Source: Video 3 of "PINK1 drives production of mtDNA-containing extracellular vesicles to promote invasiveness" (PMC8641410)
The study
The authors work with cultured MDA-MB-231 human breast cancer cells, study the extracellular vesicles these cells release, and test what mitochondrial stress and the mitochondrial kinase PINK1 do in this.

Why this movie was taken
It is one of four matched live recordings (vehicle or CCCP, each with control or PINK1 siRNA). This one, labelled "siNT CCCP", shows a cell given a nontargeting control siRNA and the mitochondrial uncoupler CCCP (10 µM), added 1 h before imaging. GFP-CD63 (green) marks late endosomes/multivesicular bodies; DsRed-mito (red) marks mitochondria. Single panel. Airyscan confocal microscopy at 37°C on fibronectin-coated glass; the two channels were imaged separately. 500 frames, one every 0.59 s, about 5 min in all, played at 30 frames per second. No clock or scale bar is visible in the first and last frames.

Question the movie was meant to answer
How do late endosomes and mitochondria move and lie relative to each other over time in a cell treated with the uncoupler?

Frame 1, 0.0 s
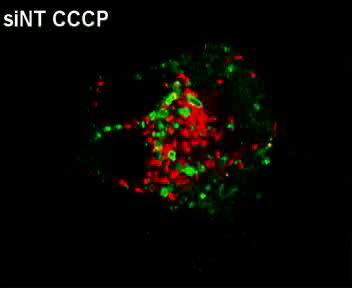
This breast cancer cell carries two organelle systems that share its cytoplasm and microtubule tracks. Mitochondria, marked by DsRed-mito, normally pump protons to hold a membrane potential that powers ATP synthesis and protein import. Late endosomes, outlined by the tetraspanin GFP-CD63, sort cargo into internal vesicles, then fuse with lysosomes for degradation or with the plasma membrane to release those vesicles. CCCP carries protons across the inner membrane and collapses the potential; in other work, this blocks PINK1 import so that it builds up on the outer membrane (PMC7511888). With PINK1 intact here, the recording asks whether late endosomes travel with or stay beside stressed mitochondria.

About an hour into CCCP, the mitochondria are mostly short rods and dots crowded into a central mass. The matched vehicle cell has long, branching tubules instead, so fragmentation fits the loss of potential (known to fragment the network, PMC5346411), though each condition is a single cell. The larger late endosomes sit within and along this mass, some as CD63 rings around an unlabelled lumen. The vehicle cell carries rings at least as large, so CCCP need not have enlarged them. Smaller ones scatter to the periphery. Several touch or partly overlap mitochondria, but a still frame at this resolution cannot separate contact, engulfment or simple crowding. The organelle-poor region beside the mass probably includes the nucleus.

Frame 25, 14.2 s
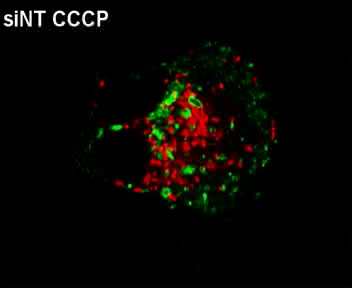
The two organelle systems run at different speeds. Small late endosomes at the periphery change position within seconds, while the central mitochondria and the larger endosomes among them barely travel. Microtubule motors probably drive the outer traffic. Crowding or tethering could hold the centre still; low ATP after uncoupling is a weaker explanation, because the central mitochondria of the matched vehicle cell are about as slow.

Proximity persists in places. The elongated CD63-ringed endosome stays against the dense mitochondrial mass throughout, and a small endosome out to one side keeps its mitochondrial neighbour while becoming more elongated. That makes chance passing less likely for these pairs, though slow organelles packed together would also stay adjacent. Elsewhere, an endosome and a mitochondrion on a thin peripheral strand draw slightly apart.

On another strand, two endosomes close up into one elongated profile beside a mitochondrion: docking, fusion or unresolved overlap. A ringed endosome deeper in the mass narrows and loses its visible lumen, perhaps by deforming or by tilting out of the focal plane.

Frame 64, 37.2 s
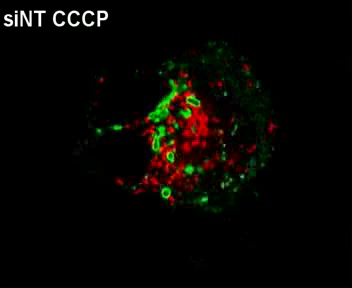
The late endosomes keep remodelling while the mitochondrial mass they border holds its layout, so contacts persist here mainly because the centre moves little. Along the edge facing the organelle-poor region, clustered endosomes draw into a more continuous CD63 band. Below it, a lobed group resolves late in the interval into one elongated ring with an unlabelled lumen. Homotypic fusion or stretching along a microtubule could do this, but so could a vesicle tilting into focus.

The endosome that had lost its lumen deep in the mass reopens as a ring and stays open, so it had not collapsed; it probably tilted or flexed. It, the elongated endosome and the round one at the lower edge all remain beside mitochondria. No DsRed-mito is evident inside their lumens, so these look like side-by-side contacts rather than engulfment.

One correction: the small outlying pair taken as persistent no longer shows a clear mitochondrial partner, through separation or loss of focus; compression makes faint peripheral signals unreliable.

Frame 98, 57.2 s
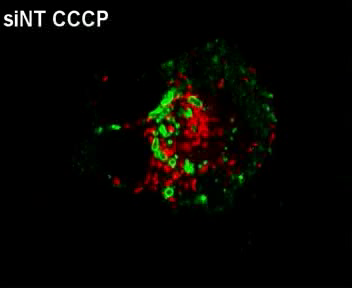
Late endosomes are changing shape and position locally, without leaving the mitochondria they border. At the edge of the organelle-poor region, the CD63 band separates into at least two elongated profiles. This weakens my fusion reading: much of the earlier band was probably separate endosomes packed together, although the current frame is also less smeared by compression.

Lower in the cell, a round endosome stretches toward a dim neighbour, draws back, then becomes larger and lobed. Docking, partial fusion or unresolved overlap could each do that. Nearby, the small oval ring rounds up and shifts slightly, mostly near the end, still among mitochondria.

Meanwhile the dense mitochondrial mass keeps its layout. CD63 endosomes continue to flank one mitochondrial fragment beside it, but gaps remain, so this is not visible engulfment. At the periphery, a cluster of small endosomes disperses within seconds, while the endosome and mitochondrion on the thin strand hold their spacing. Thus not all outer organelles are moving freely.

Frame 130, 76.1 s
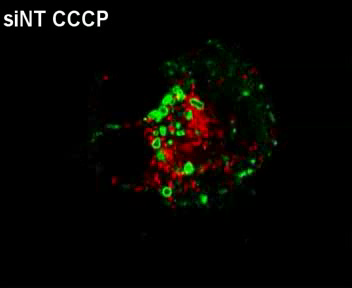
Late endosomes now meet one another as well as mitochondria. The small round ring low in the mass approaches the larger lobed endosome and lies against it by about 64 s. It then loses its lumen and fades almost completely, while its partner becomes compact and round. Homotypic fusion would fit, but the partner does not clearly grow, so the ring may have slipped out of focus.

The band along the organelle-poor edge resolves into several rounded, partly ringed endosomes, confirming that it was largely a packed row. Below it, the elongated ring shortens and broadens, so its shape is flexible. At the band's upper end, a small patch of DsRed-mito overlaps a lobed CD63 profile from about 67 s onward. This is not a new encounter of the whole band: about a quarter of its upper part overlapped DsRed-mito at the start and only about 5% does now, so these endosomes have mostly lost their overlap with mitochondria. The remaining patch could be enclosure or, as easily, vertical overlap.

Endosomes still flank the trapped mitochondrial fragment, and the dense mass stays put. At the periphery, one endosome stretches, then looks beaded, probably through tubulation or several vesicles aligning on a microtubule.

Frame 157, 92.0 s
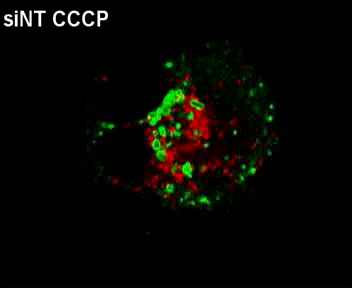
The most abrupt endosome change comes at the cell's lower edge. A large, round CD63 ring holds its shape and open lumen until about 87 s, then within 3 s shrinks to an irregular patch overlapping DsRed-mito, while small CD63 puncta become more evident along the nearby edge. Fusion with the plasma membrane would release internal vesicles and spread CD63 into the surface, but rupture, fragmentation or a slip out of focus fits equally well; release itself is not visible.

Beside the compact endosome low in the mass, a dim CD63 profile overlapping DsRed-mito reappears by about 90 s. If this is the ring that had faded there, it went out of focus rather than fusing.

At the band's upper end, a small DsRed-mito patch remains within or across ringed CD63 profiles, still only about 5 to 7% of that part of the band. Persistence of so small a patch fits a mitochondrion lying beside or beneath the row as well as one held by it. The beaded peripheral endosome resolves into separate spots, favouring aligned vesicles over one tubule. The mitochondrial mass still barely moves.

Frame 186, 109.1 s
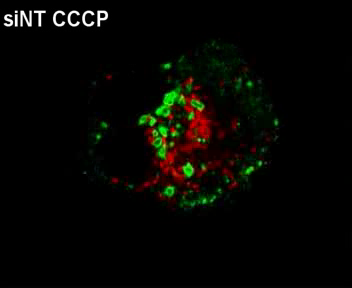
The lower-edge endosome has not emptied itself at the surface. The irregular CD63 patch left there blurs, then regains a compact ring with an open lumen by 109 s, so my plasma-membrane fusion reading is now less likely than tilting, flexing or leaving focus. CD63 puncta nearby spread into a row along the cell edge, but nothing ties them to that endosome.

The packed row beside the organelle-poor region loosens. Between about 103 and 109 s its lower endosomes move outward and separate, with DsRed-mito between them, perhaps pulled by motors or freed from neighbours. At its upper end, the ringed profile overlapping DsRed-mito shrinks to a small remnant after 103 s, which weakens the case for stable enclosure. The dim overlapping profile beside the compact endosome also fades again.

On the strand across the organelle-poor region, the endosome that long lay beside a mitochondrion keeps edging outward, while DsRed-mito on the strand dims. That pair separates, though the mitochondrion may also have left focus.

Around 100 s a thin CD63 line crosses the mitochondrial mass, then only puncta remain: possibly a brief tubule, or a vesicle blurred by movement. The mass itself, with the elongated endosome against it, keeps its layout.

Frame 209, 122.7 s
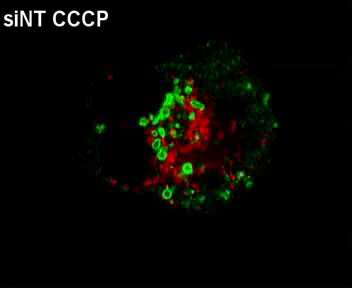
A late endosome now comes to overlap a mitochondrial fragment. The fragment had been flanked by CD63 endosomes with gaps between; from about 114 s the one below it shifts to its side and then across it, so that the CD63 signal at the fragment rises from about a tenth of its DsRed-mito signal to more than half by 120 s. Wrapping, uptake or an endosome sliding above or below the fragment could each do this.

The lower-edge endosome dims briefly, then from about 114 s holds a crisp, round ring with an open lumen. That strengthens the case that it stayed intact and merely tilted or left focus. The nearby row of CD63 puncta breaks into scattered clusters within seconds, independently of it.

On the far side of the organelle-poor region, two small endosomes draw together into one lobed profile by 123 s; docking or fusion is possible, but separate lobes remain. Beside this region, the paired endosomes separate: one stays as an isolated ring while the other rejoins the row. Lower in the row, two ovals remain pressed together beside mitochondria without merging, so prolonged contact need not mean fusion.

The dim CD63 profile overlapping DsRed-mito beside the compact endosome returns, again suggesting movement through focus. The mitochondrial mass barely moves, and the elongated endosome stays against it.

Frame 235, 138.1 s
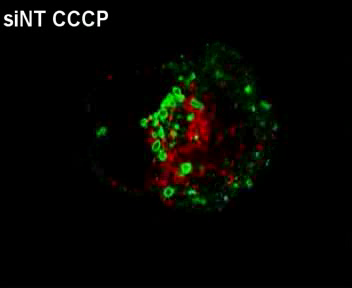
Late endosomes make and break contacts with one another while one keeps its cover over a mitochondrial fragment. That fragment, beside the mass, was flanked earlier; its CD63 signal matches its DsRed-mito from about 130 s and stays so to 138 s. Its DsRed-mito dims faster than the neighbouring mass, which enclosure could cause, but so could the fragment slipping under the endosome and out of focus. It is now the best candidate for uptake in this cell, still unproven. A separate CD63 spot inside the mass holds position; tethering would fit, but the mitochondria around it are equally still.

Across the organelle-poor region, the two small endosomes that had drawn together separate by 128 s, then close up again into a lobed profile by 138 s. The earlier joining was therefore reversible docking or close passing, not completed fusion.

At the upper end of the packed row, a ringed endosome opens a clear lumen. The round endosome beside it shrinks from view after about 133 s, and by 138 s a thin, irregular CD63 profile lies slightly farther out. It may have stretched and moved outward along a microtubule, or left focus while another vesicle arrived.

The lower-edge ring shifts slightly inward and its lumen narrows, then reopens, again arguing that it remains intact.

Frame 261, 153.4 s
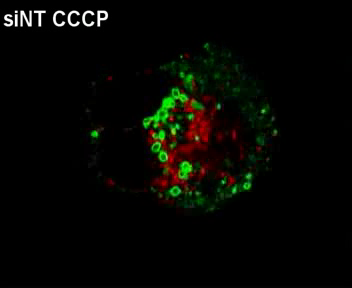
The late endosomes keep changing shape and partners around a mitochondrial mass that again barely moves. The compact endosome low in the mass becomes angular, extends toward its neighbouring mitochondria from about 148 s, and by 153 s carries a smaller CD63 ring with its own lumen. Fission could produce this, but the position matches the ring that faded there earlier, so a docked neighbour returning to focus is at least as likely, and the case for their fusion weakens further.

Across the organelle-poor region, the reversible pair condenses into one compact spot by about 146 s, then shifts outward in the last few seconds. This fits fusion followed by transport, though one partner may overlap the other or have left focus. The lower-edge ring slides sideways after about 146 s, still intact.

Near the opposite edge, a small endosome lies beside a mitochondrion from about 140 to 148 s, then fades: a brief association. The elongated endosome loses its visible lumen but stays against the mass, probably by tilting or defocusing.

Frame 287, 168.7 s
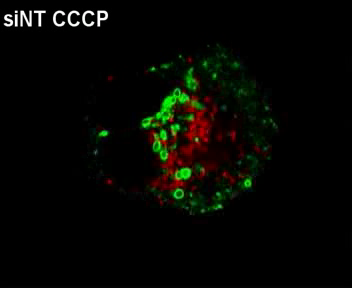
A docked pair of late endosomes low in the mitochondrial mass reorganises without merging. The small CD63 ring swings from below the compact endosome to its side between about 158 and 163 s, keeping its own lumen while its partner's fills in. Moving around each other while staying attached suggests a real tether, and makes it less likely that the ring was merely crossing focus, though no completed fusion or fission is seen. The ring's outer face still overlaps DsRed-mito.

Across the organelle-poor region, the condensed endosome moves inward quickly between about 160 and 162 s, stretches along its path, then drifts partly back. Reversal fits opposing dynein and kinesin pulling, so some motor transport probably continues despite uncoupling. Its elongated form leaves my fusion reading open. Small CD63 vesicles also line up along this region's upper edge from about 161 s.

The lower-edge ring stays open, and the CD63 spot inside the nearly still mitochondrial mass remains in place.

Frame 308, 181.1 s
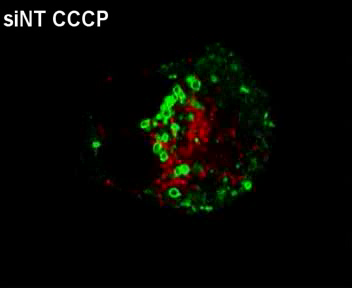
Small late endosomes travel past mitochondria without carrying them along. The condensed endosome across the organelle-poor region rounds up and drifts outward and along the cell edge, fastest after about 174 s, while a dim DsRed-mito profile stays near its earlier position. It remains one compact spot, which fits completed fusion somewhat better, though partners this small could overlap.

Low in the mass, the docked pair stays attached, the small ring keeping its own lumen until about 179 s. By 181 s the boundary between them is less clear; this could be early merging or a tilt out of focus, and such losses have reversed before.

At the row's upper end, two ringed endosomes press together lengthwise but keep separate outlines, and a neighbouring ring opens its lumen. The lower-edge ring glides sideways until about 175 s, then stops, so its movement comes in bursts, as expected of motors or released tethers. Near the opposite edge, another ring loses its visible lumen. The mitochondrial mass and the CD63 spot inside it stay put.

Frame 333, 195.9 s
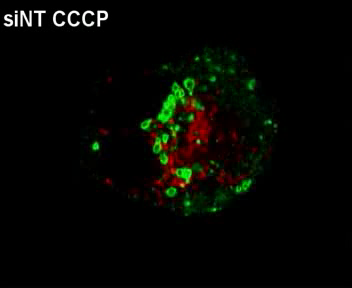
The docked pair low in the mitochondrial mass is still two endosomes: the small ring shows its own lumen again by about 193 s, so the unclear boundary at 181 s was not completed merging. A small CD63 vesicle appears beside the pair from about 191 s, and by 196 s the larger partner has become irregular and reaches toward mitochondria on that side. It may be tethering or fusing with the vesicle, or being pulled along a microtubule.

Near the opposite edge, the endosome that had lost its lumen reopens, then elongates and ends beside a smaller ringed profile. A separate small profile lies there at 193 s, which favours docking over fission.

At the row's upper end, the lengthwise pair keeps separate ringed outlines. On the larger ring beyond it, a small CD63 vesicle sits at one side by about 191 s, parts slightly, then lies beneath the ring by 195 s and gives it a teardrop outline pointing toward mitochondria. A vesicle docking and moving around the ring explains this better than traction on its membrane, though a short tubule could look alike. A small vesicle also pauses beside a mitochondrial strand, then fades. The endosome across the organelle-poor region has stopped travelling, and the mitochondrial mass keeps its layout.

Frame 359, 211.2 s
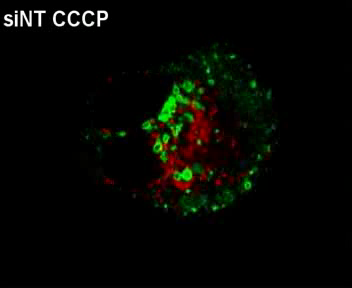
The late endosome across the organelle-poor region resumes fast travel. It stays near the cell edge until about 206 s, then by 209 s moves inward past the neighbouring mitochondrion, stretched along its path, and continues inward alone. A burst after a long pause suggests motors re-engaging, probably dynein. A dim CD63 profile remains beside the mitochondrion at 211 s: a fragment shed by fission, or a separate vesicle, which would leave my fusion reading unproven.

Low in the mass, the larger partner retracts its extension by about 198 s and leaves the small vesicle behind, favouring brief tethering over fusion. The docked ring stays distinct but shrinks in profile. Near the opposite edge, the smaller ringed profile separates by about 201 s and fades, leaving one round ring, so that contact was docking.

The lower-edge ring dims by 198 s and is still missing at 211 s. Plasma-membrane fusion is possible, but its earlier return makes loss of focus equally plausible. The mitochondrial mass keeps its layout.

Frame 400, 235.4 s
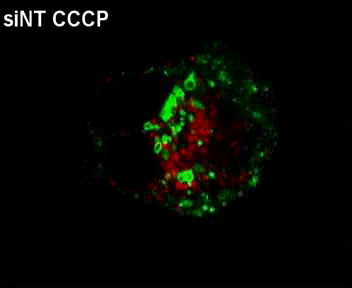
The travelling late endosome completes its inward run and meets another endosome. By 215 s it has reached the ring at the inner border of the organelle-poor region, which now bears a tapered CD63 tail pointing back along the track; by about 219 s only a round ring remains. Delivery followed by fusion would fit, but the ring does not clearly enlarge, so overlap or loss of focus remains possible. Its former mitochondrial neighbour stays behind, then fades. By 235 s this ring extends the other way, toward mitochondria.

Low in the mass, from about 212 s a CD63 bead at the edge of a mitochondrial clump bridges the larger docked endosome and the small vesicle lying beyond it. The bead overlaps DsRed-mito and is still there at 235 s, so the link to that vesicle was renewed, by docking or a beaded tubule. The larger endosome becomes angular, then from about 223 s the docked pair draws into a compact profile. A small lumen persists at 235 s, so they are pressed tighter but not demonstrably merged.

Beside the packed row, a curved CD63 profile resolves into two spots by 223 s, through fission or the parting of neighbours. The ring near the opposite edge shifts outward and loses its lumen. The mitochondrial mass stays put.

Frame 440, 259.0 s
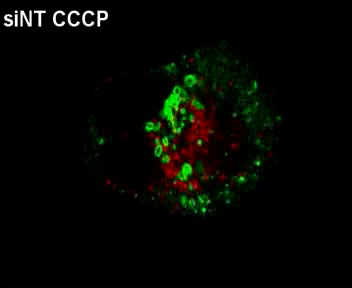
The docked pair low in the mitochondrial mass is still two endosomes. It tightens to one profile around 239 s, but the small ring shows its own lumen again by 247 s, then swings from its partner's side to beneath it by 255 s. At 259 s its lumen fills in while its partner's opens, so the two still orbit each other without demonstrable fusion.

Endosome extensions prove short-lived or divisible. The tapered tip on the ring beyond the row's upper end is gone by 239 s, fitting brief traction or tubulation. The ring beside the organelle-poor region keeps its extension until about 255 s, then lies next to a separate CD63 spot: fission is possible, but the extension may have been a docked neighbour.

The packed row resolves a small ring at its upper end and, from about 251 s, sends a thin CD63 profile inward across DsRed-mito toward smaller endosomes. This could be a tubule or aligned vesicles, and the overlap does not show enclosure. The mitochondrial mass and its CD63 spot stay put.

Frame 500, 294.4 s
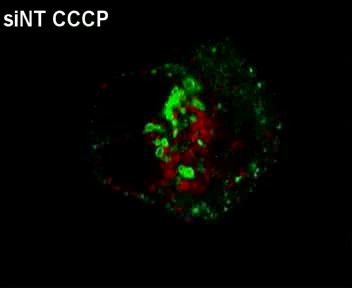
The docked late endosomes low in the mitochondrial mass complete another swing without merging. The small CD63 ring moves from beneath its partner to its side by about 271 s, then to its upper flank by 283 s, where it stays with its own lumen open to the end. Such long attachment supports a tether, with motors or local cytoplasmic flow perhaps turning the pair. Below them, a mitochondrial clump shows a dim centre at about 261 to 271 s: possibly a swollen or ring-shaped mitochondrion, or several fragments around a gap.

The thin CD63 profile below the packed row breaks into a curved string of spots by about 277 s, favouring aligned vesicles over one tubule. One elongated profile still overlaps DsRed-mito at the end, without demonstrating enclosure. The CD63 spot inside the mass elongates from about 277 s but holds position.

At the lower edge, an elongated ring appears near 271 s, then only small profiles remain, so the missing endosome's fate stays unresolved. DsRed-mito has dimmed steadily to about half its starting level while CD63 has not, probably by bleaching, so late disappearances of mitochondria are weak evidence. Over five minutes, endosomes reorganise beside a mitochondrial mass that only creeps. Central mitochondria are also slow in the matched vehicle cell, so this stillness cannot be credited to CCCP.

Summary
After about an hour in CCCP, this cell's mitochondria lie mostly as short pieces in a central mass, whereas the matched vehicle cell has long, branching tubules; that fits fission after loss of membrane potential. Late endosomes stay active around the mass, which only creeps over five minutes. Larger CD63 rings pack beside the organelle-poor region, probably the nucleus, while small vesicles travel at the periphery. The upper part of this row overlaps DsRed-mito most at the start (about a quarter of its area) and little after 57 s. From about 114 s a CD63 endosome comes to lie over a mitochondrial fragment beside the mass, and the two signals coincide from about 130 s. The lower-edge ring collapses from view at 87–90 s, reopens by 109 s and disappears by 198 s, its fate unknown. One endosome travels in bursts (160–162 s, 206–215 s), leaving its mitochondrial neighbour behind. From about 153 s, a small ring moves around a larger endosome low in the mass, still unmerged at 294 s.

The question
Partly. Late endosomes and mitochondria lie close together but mostly do not travel together. The elongated endosome stays against the mass at 0, 76.1, 138.1, 195.9 and 294.4 s, and the packed row and docked pair also remain beside mitochondria. Because both partners are nearly stationary, tethering and crowding cannot be separated. CD63 area carrying DsRed-mito (11–20%) is no greater than when one channel is displaced, so most association is side by side. Peripheral endosomes meet mitochondria and leave without them (140–148 s, 206–211 s). The fragment covered from about 114 s is the best candidate for enclosure, but one optical plane, with channels imaged separately, cannot prove uptake. No cargo transfer or release is visible. The vehicle cell's central mitochondria are about as slow, so stillness is not a CCCP effect; with one cell per condition, the role of PINK1 stays open.

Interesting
First, the docked pair changes orientation repeatedly (153–294 s) without completed fusion. The endosomes may be tethered but blocked before fusion. The long association is fairly secure, the block a guess. Rapid volumetric imaging with depletion of HOPS tethers or Rab7 would test it.

Second, endosomes move in fast, reversing bursts despite the uncoupler, as small ones also do in the vehicle cell, suggesting that glycolytic ATP still supports motors. The movement is clear, its energy source unknown. A cytosolic ATP sensor, glycolysis inhibition and acute dynein or kinesin inhibition would separate these causes.

Third, one mitochondrial fragment loses DsRed-mito faster than the nearby mass as CD63 comes to cover it (113–142 s). In other cells, uncoupled mitochondria can be taken whole into Rab5 endosomes that mature into late endosomes, but this needs Parkin (PMC5290275). The overlap is clear; uptake is a guess, because the fragment may simply have left focus. Three-dimensional imaging with an acid-sensitive mitochondrial reporter, with and without PINK1, would test it. Open endosome lumens show no lasting increase here and are larger in the vehicle cell, so these movies do not support swelling by CCCP.

